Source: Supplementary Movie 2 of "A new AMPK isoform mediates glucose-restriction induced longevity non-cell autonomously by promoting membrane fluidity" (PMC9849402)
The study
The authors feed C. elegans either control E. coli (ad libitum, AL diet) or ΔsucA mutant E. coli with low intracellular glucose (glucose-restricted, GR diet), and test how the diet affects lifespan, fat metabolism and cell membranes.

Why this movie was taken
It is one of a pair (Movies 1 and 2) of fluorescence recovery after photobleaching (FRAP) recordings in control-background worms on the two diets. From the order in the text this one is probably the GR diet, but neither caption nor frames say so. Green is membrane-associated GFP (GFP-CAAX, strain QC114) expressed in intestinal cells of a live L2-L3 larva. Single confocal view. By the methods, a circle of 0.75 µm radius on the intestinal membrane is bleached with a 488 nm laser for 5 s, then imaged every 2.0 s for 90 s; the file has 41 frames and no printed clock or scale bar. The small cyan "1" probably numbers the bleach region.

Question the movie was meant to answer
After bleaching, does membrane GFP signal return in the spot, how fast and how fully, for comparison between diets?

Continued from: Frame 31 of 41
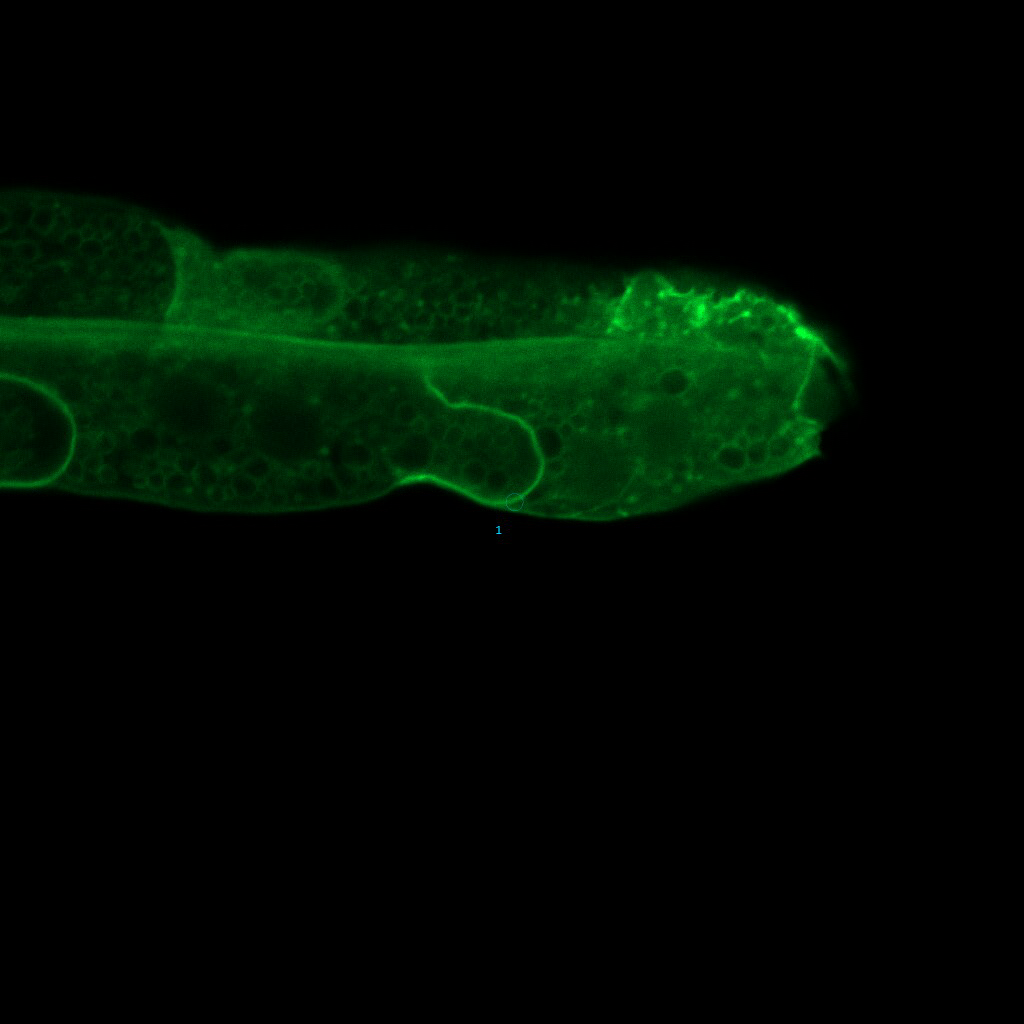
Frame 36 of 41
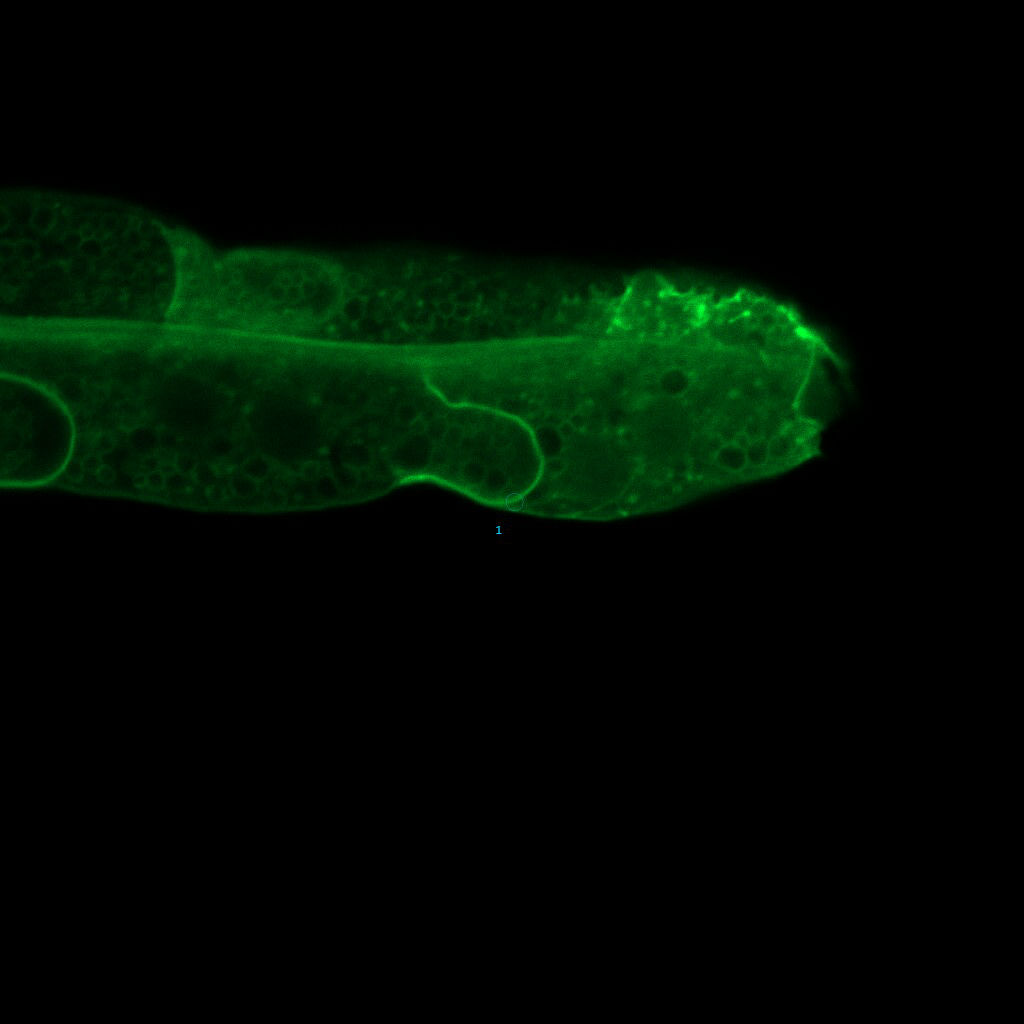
The contact has not changed between frames 31 and 36, about 50 to 60 s after the bleach image at the stated interval. GFP-CAAX in the circle stays at about 68% of its starting level, so the plateau holds and no late-returning membrane pool has appeared. The lobe's inner haze still gains a little, reaching about 83%.

The lasting brightness differences are informative in themselves. If the anchored protein moves as freely elsewhere as it seems to here, it should even out along any continuous membrane within a cell. Yet the contact stays brighter than the thin basal edge, and the clusters and short rod at the gut end keep their layout and remain the brightest structures, although the clusters have faded by about a tenth since the start. The fading is uneven, so slow focus drift probably adds to imaging loss. The contact's excess fits two membranes pressed together, while the clusters probably hold folded or stacked membrane, or compartments cut off from the surface. Local trapping of GFP-CAAX could look the same, and only bleaching a cluster would separate these.

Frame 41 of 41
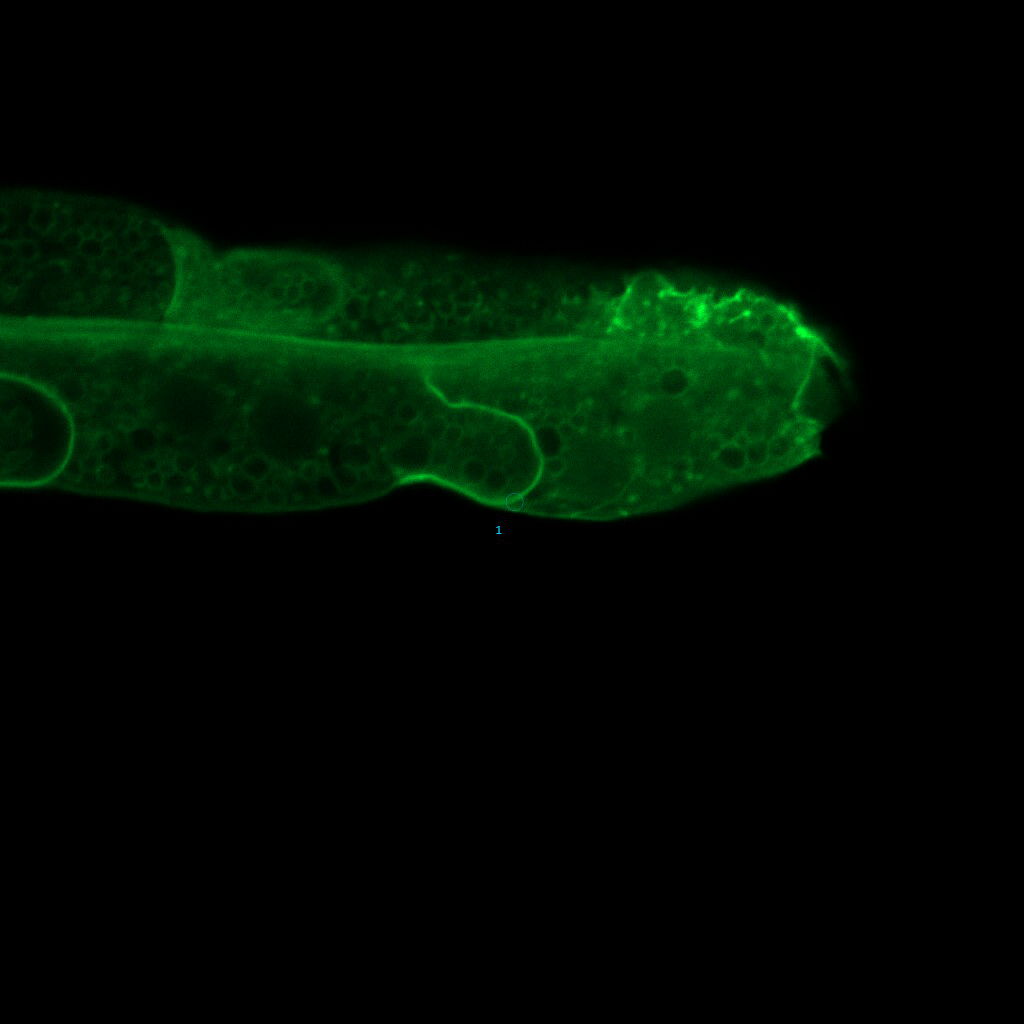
The membrane ends the recording at its plateau: from about 60 to 70 s after the bleach image at the stated interval, GFP-CAAX in the circle holds at about 68% of its starting level. Half of the total return came within about 5 to 6 s, three quarters by 10 to 12 s, and nine tenths by about 20 s.

The deficit looks largely shared. The contact on either side also settles below its starting level, at about 70 to 80%, and a distant unbleached contact has lost about 3% to imaging. Most of the shortfall is therefore GFP the laser destroyed, now spread along the membrane, with room for only a small fraction trapped in the circle. A largely mobile pool in a continuous bilayer is the likeliest reading.

The lobe's interior is still edging up, to about 85%, so internal GFP recovers more slowly than the membrane, although slow drift of the tissue adds uncertainty.

Mobility also reflects membrane folding, crowding and the size of the bleach, so it is only an indirect measure of lipid fluidity. This one worm cannot show whether diet changed it; that needs normalised curves from many animals on both diets.

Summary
The intestinal cells of this larva carry GFP-CAAX, a lipid-anchored protein expected to drift within the inner leaflet of the plasma membrane. In frames 1–5 it runs unbroken and steady along the bulging contact between two cells. The bleach appears at frame 6, cutting GFP in the circle to roughly a tenth and removing more than half of it over some 8 to 9 µm of contact, with similar dimming inside both adjoining cells. At the stated 2 s interval, a faint line bridges the circle by 2 s (frame 7), just over half the starting signal is back by 10 s (frame 11), and recovery levels off between 20 and 40 s (frames 16–26). It then stays flat, at about 68% of the start, to 70 s (frame 41).

While the circle brightens, the contact 7 to 12 µm away dims further in the first 10 s, but distant contacts do not. That exchange favours lateral diffusion through an intact bilayer. The contact as a whole also gains signal, so membrane outside the focal plane, and perhaps internal GFP, must contribute. The tissue drifts slowly: one end of the view moves by about 0.4 to 0.5 µm, and a lobe rim in the opposite cell row gradually fades by about a tenth, so small late changes are uncertain.

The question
Yes, membrane GFP returns to the spot: the contact is intact in frame 1, dark in frame 6, and continuous again by frame 11. Half of the return takes about 5 to 6 s and nine tenths about 20 s, to a plateau near 68% of the start. Completeness is only partly answered. Flanking contact also ends low, at about 70 to 80%, and imaging costs about 3% at a distant contact, so most of the deficit is probably destroyed GFP shared along the membrane, not trapped protein. A mobile fraction needs a model of the broad bleach. The movie cannot answer the diet comparison. The contact in companion Movie 1 recovers more slowly, with half the return after about 10 to 13 s and signal still creeping up late, but these are single worms with differently shaped contacts and bleached areas, and diet is not stated. Recovery also reports protein mobility and not lipid fluidity alone.

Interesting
The gut cells meet at rounded, protruding lobes in at least three places, and the bright line under the bleached lobe suggests that one cell underlaps its neighbour. Interlocking could strengthen the epithelium or reflect squeezing during mounting. The shape is clear, its function a guess; z-stacks with single-cell labelling in freely mounted worms would help.

The haze and compartment rims inside the lobe drop to about 59% at frame 6 and climb slowly to about 85% by frame 41, long after the contact has levelled off. A slowly exchanging internal pool is one explanation; out-of-focus membrane or drift could add to it. I am sure of the dimming, moderately sure of the slow rise, and less sure of the cause; bleaching the lobe interior alone, with organelle markers, would test it, and a fixed-sample control would reveal reversible dark GFP.

Bright GFP-CAAX clusters persist at the gut end throughout, fading by about a tenth. They may be folded membrane, isolated compartments or trapped protein. Their persistence is certain, their identity is not; bleaching a cluster and electron microscopy would separate these.

